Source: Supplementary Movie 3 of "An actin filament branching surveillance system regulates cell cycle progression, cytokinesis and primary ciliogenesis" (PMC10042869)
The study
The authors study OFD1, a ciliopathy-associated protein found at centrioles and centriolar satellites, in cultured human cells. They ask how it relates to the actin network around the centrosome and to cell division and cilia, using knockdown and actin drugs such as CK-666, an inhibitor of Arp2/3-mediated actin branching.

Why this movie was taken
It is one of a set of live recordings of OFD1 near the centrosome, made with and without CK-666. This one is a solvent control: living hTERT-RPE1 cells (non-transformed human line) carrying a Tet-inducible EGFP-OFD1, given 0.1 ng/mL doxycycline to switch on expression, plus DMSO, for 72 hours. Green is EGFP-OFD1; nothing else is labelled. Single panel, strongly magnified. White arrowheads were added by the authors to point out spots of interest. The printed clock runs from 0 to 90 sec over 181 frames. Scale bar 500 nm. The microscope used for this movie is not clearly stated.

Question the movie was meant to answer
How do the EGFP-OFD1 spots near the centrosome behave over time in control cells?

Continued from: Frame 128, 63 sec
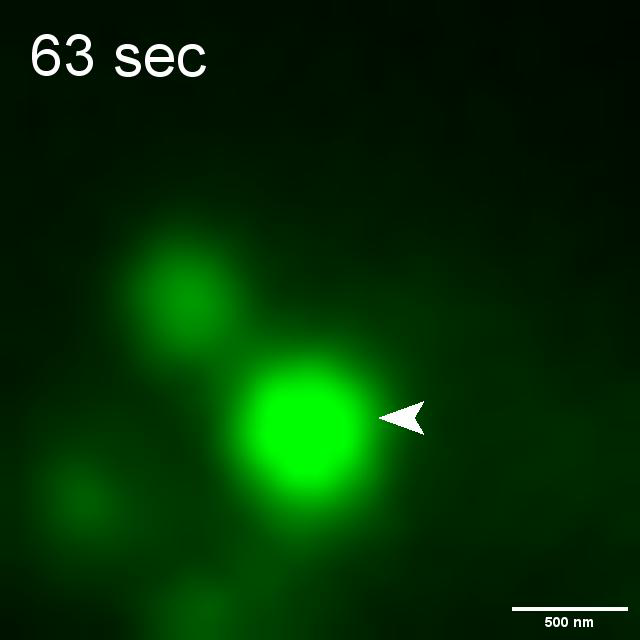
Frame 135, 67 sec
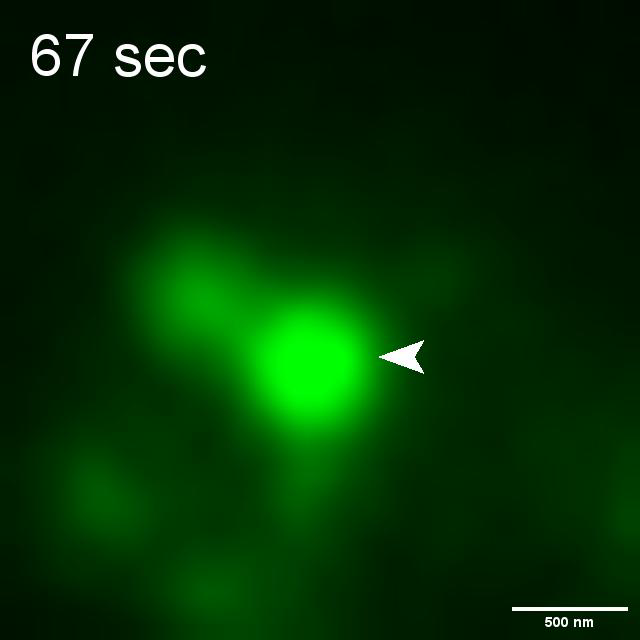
The arrowed OFD1 body lengthens again within about a second, so its rounding at 63 seconds was not stable coalescence. By 64 seconds it is stretched obliquely along the line to the arm granule, and it stays elongated until 66 seconds, with a slight waist. Two linked granules turning in and out of end-on view explain this more simply than fusion, though a soft fused body being deformed remains possible. In the last half second it becomes round again, shifting about 0.2 µm mainly as its lower end draws in. A dim tail is left at that end, probably the weak granule uncovered again, though shed material is possible.

The arm granule darts about 0.25 µm in to meet the body by 64 seconds, brightening where they overlap, then backs off within about a second. It barely moves during the body's final jump, which closes the gap to about 0.55 µm with signal joining them. The two therefore take turns moving: repeated contact without lasting capture, from motor pulls, elastic links or confined diffusion.

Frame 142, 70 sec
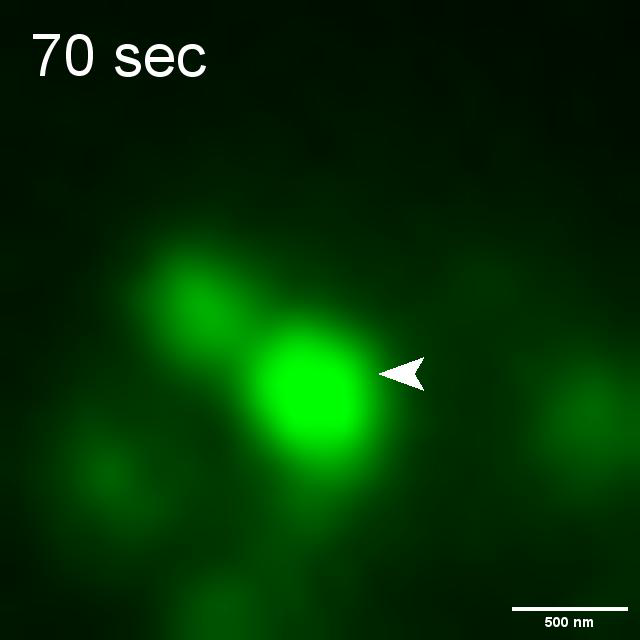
The arrowed OFD1 pools stay packed together as one compact body, the longest stretch so far without visible separation, so a lasting association or fusion gains a little support. The body stays nearly round until about 69 seconds, then slides roughly 0.15 µm away from the arm granule and lengthens slightly and obliquely by 70 seconds. Two granules aligned in depth and beginning to tilt would look the same, and the saturated core still hides any boundary. The dim tail shortens as the body moves over it, which again fits overlap with a weak granule better than shed material.

The arm granule follows by less than 0.1 µm. The gap stays near 0.55 to 0.6 µm, with faint joining signal, so the pair has paused close together without docking.

A granule, probably the isolated one, returns from the field edge after 68 seconds and moves inward about 0.3 to 0.4 µm, to roughly 1.2 µm from the body. The far-side focus barely shifts, so this is not simple drift; a slow motor-driven approach or diffusion are both possible.

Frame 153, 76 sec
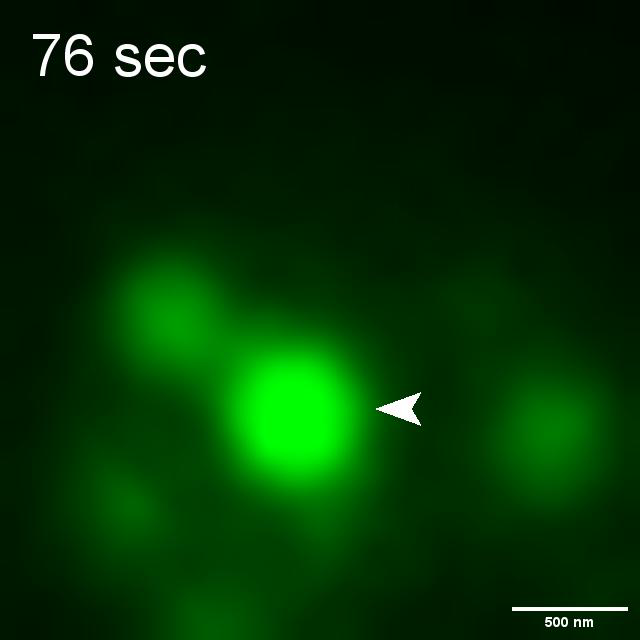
The arm granule makes another brief visit to the arrowed OFD1 body without being captured. After hovering about 0.6 µm away, it darts in roughly 0.2 µm between 73 and 74 seconds, closing the gap to about 0.45 µm and overlapping the body's signal. It then springs back 0.25 to 0.3 µm within the next second, to about 0.65 µm. The body moves less than 0.1 µm meanwhile, so drift cannot explain the visit. A compliant tether, alternating motor pulls or confined diffusion could; protein exchange on contact is unresolved.

The arrowed body lengthens slightly at 71 seconds, then stays nearly round to the end, extending its compact phase. That modestly favours lasting association, but saturation still hides fusion. The dim tail remains beside it.

The probable isolated granule steps inward about 0.2 µm between 71 and 72 seconds, to about 1 µm from the body, then slides sideways and stops approaching. Its late slide follows much the same direction as the body and far-side focus, so some shared drift is likely.

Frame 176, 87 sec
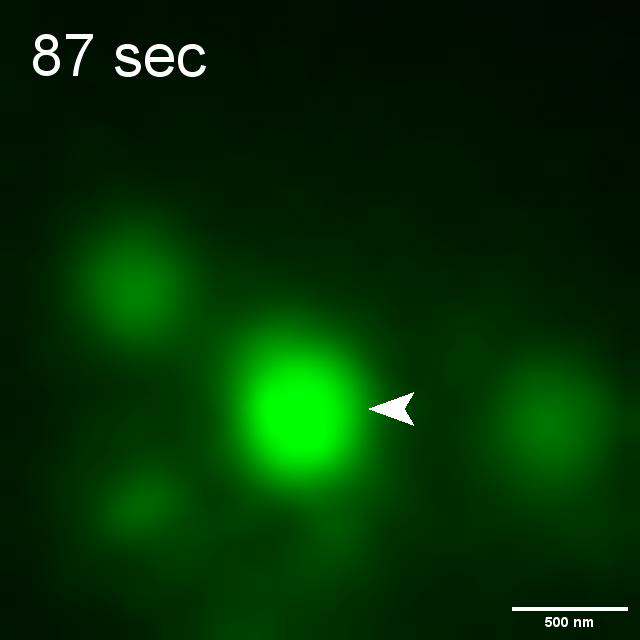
The arm granule makes one more darting visit to the arrowed OFD1 body, then gradually leaves, while that body holds together. Between 77 and 78 seconds the arm jumps in by more than 0.2 µm within half a second, closing the gap from nearly 0.7 to under 0.5 µm and overlapping the body's signal. It is already backing off at the next half second. Coming about three seconds after its previous visit, this looks like the same reversible contact, again without capture. The arm then withdraws over nine seconds, leaving a gap of about 0.9 µm with almost no joining signal. This slow retreat fits diffusion through a crowded mesh better than a sustained motor run, and any tether must be long, weak or released.

The arrowed body remains essentially round and shifts only about 0.1 µm. Having gone some 20 seconds with only brief, slight lengthening, it now makes lasting tight association or fusion more likely than two loosely linked granules turning freely, as I had preferred. Saturation still hides any internal boundary.

The probable isolated granule lingers about 1.1 µm away without docking, so the OFD1 pools associate selectively: nearness alone does not lead to merging.

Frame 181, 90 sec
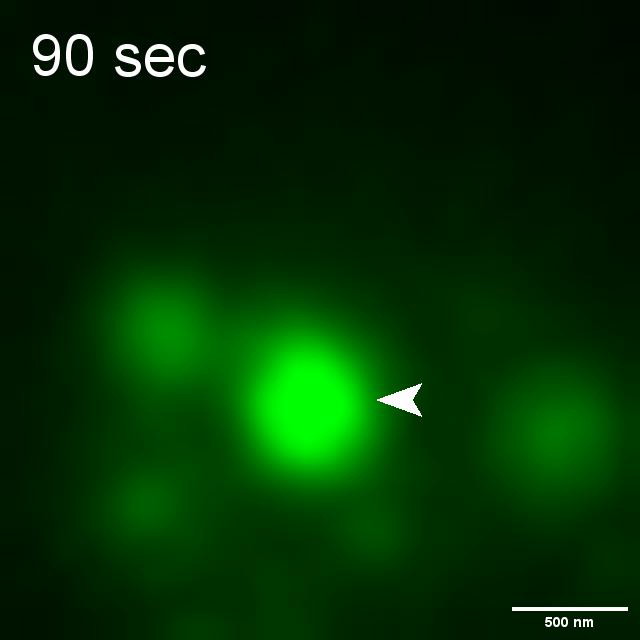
The arm granule darts back toward the arrowed OFD1 body, so its slow retreat was another excursion, not release. It creeps in slightly until 88 seconds, then covers about 0.25 µm in half a second, closing the gap from about 0.85 to 0.64 µm as joining signal strengthens. By 90 seconds it has backed off to about 0.7 µm. The body barely moves, so drift is not responsible. A dynein-driven step, elastic recoil or diffusion could be.

The dim tail also shifts about 0.2 µm in that half second, mostly sideways around the body, and rounds into a faint focus that briefly stands up to 0.7 µm from the body's centre before edging back. This supports its being a separate weak granule, though earlier shedding cannot be excluded.

The body stays compact to the end, nearly half a minute after rounding. In this control, OFD1 pools make frequent reversible approaches, and one pair probably associates lastingly. Saturation leaves fusion unproven, and Arp2/3's role needs the CK-666 comparison.

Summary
OFD1 near the centrosome is held in small pools, probably mostly centriolar satellites, which from other work move partly along microtubules and partly by diffusion, and can fuse and split (PMC6776500). Here the pools repeatedly approach and part within seconds, consistent with motor steps, elastic links or confined diffusion. At 0 sec two arrowed pools lie about 0.4 µm apart, joined to a dimmer arm granule in a hook. The pair turns and shifts as a unit. A weak granule comes out beside its lower pool at 19 to 20 sec and stays close by as a dim tail. The arm loosens (21 sec), swings back (25 sec) and separates again (49 sec). The pair recoils from 51 to 54 sec, overshoots to 58 sec and returns by 60 sec, broadening as its foci become inseparable. It rounds into one body by 63 sec, stretches until 66 sec, then stays compact, with only brief, slight lengthening, to 90 sec. The arm granule darts in to this body around 64, 74, 77 and 89 sec without being captured. The isolated granule leaves by 39 sec, probably shows again at the edge around 54 to 56 sec, and probably the same one returns after 68 sec.

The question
Partly answered. In this control cell, EGFP-OFD1 spots are mobile, make reversible contacts, and one neighbouring pair becomes a single lasting body. The 0, 21 and 49 sec frames show two joined pools; 63 and 90 sec show one, which the authors mark with a single arrowhead and describe as a fusion event. Coalescence is the likeliest reading, because the compact state lasts over 20 seconds, but the stretching at 64 to 66 sec, the saturated core and possible end-on alignment in depth leave tight packing open. In the authors' companion control a compact body elongates and resolves into two spots about 0.6 µm apart, so such a state need not be permanent. In their CK-666 recording two neighbouring pools keep about 0.5 µm apart for the whole 90 seconds and none visibly merge. That agrees with branched actin promoting these events, but with one recording per condition, chosen by the authors, it cannot establish it. Without centriole, satellite or actin markers, the movie cannot identify the pools or what moves them.

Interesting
1. The arrowed pools associate lastingly, whereas the arm granule touches the resulting body repeatedly and leaves. Granules may differ in composition, or the pair may share a scaffold. The contrast is fairly clear, its cause uncertain. Two-colour imaging with PCM1 and a centriole marker, in three dimensions, would test this.

2. The compact body looks much brighter than either pool at the start, yet judged from its unsaturated flanks its total late in the movie roughly equals the two starting pools added together. Added signal therefore suffices, and no large recruitment of OFD1 is needed; a further rise from 55 to 63 sec is temporary and probably reflects an overlapping weak granule and better focus. Confidence is moderate, because the core is saturated and addition fits both fusion and stacking in depth. Unsaturated imaging through depth, plus photobleaching half of the body to see whether OFD1 mixes, would separate these.

3. The granule about 1.1 µm from the body at 90 sec peaks at about half the brightness of the isolated granule at 0 sec, but it is about a quarter broader and its total is only some 30% lower; the arm granule also loses about a third. If it is the same granule, defocus and bleaching explain most of the change, with little need for OFD1 loss. Confidence is low because its track is broken. Continuous three-dimensional tracking with a photoconvertible OFD1 would follow both identity and protein loss.

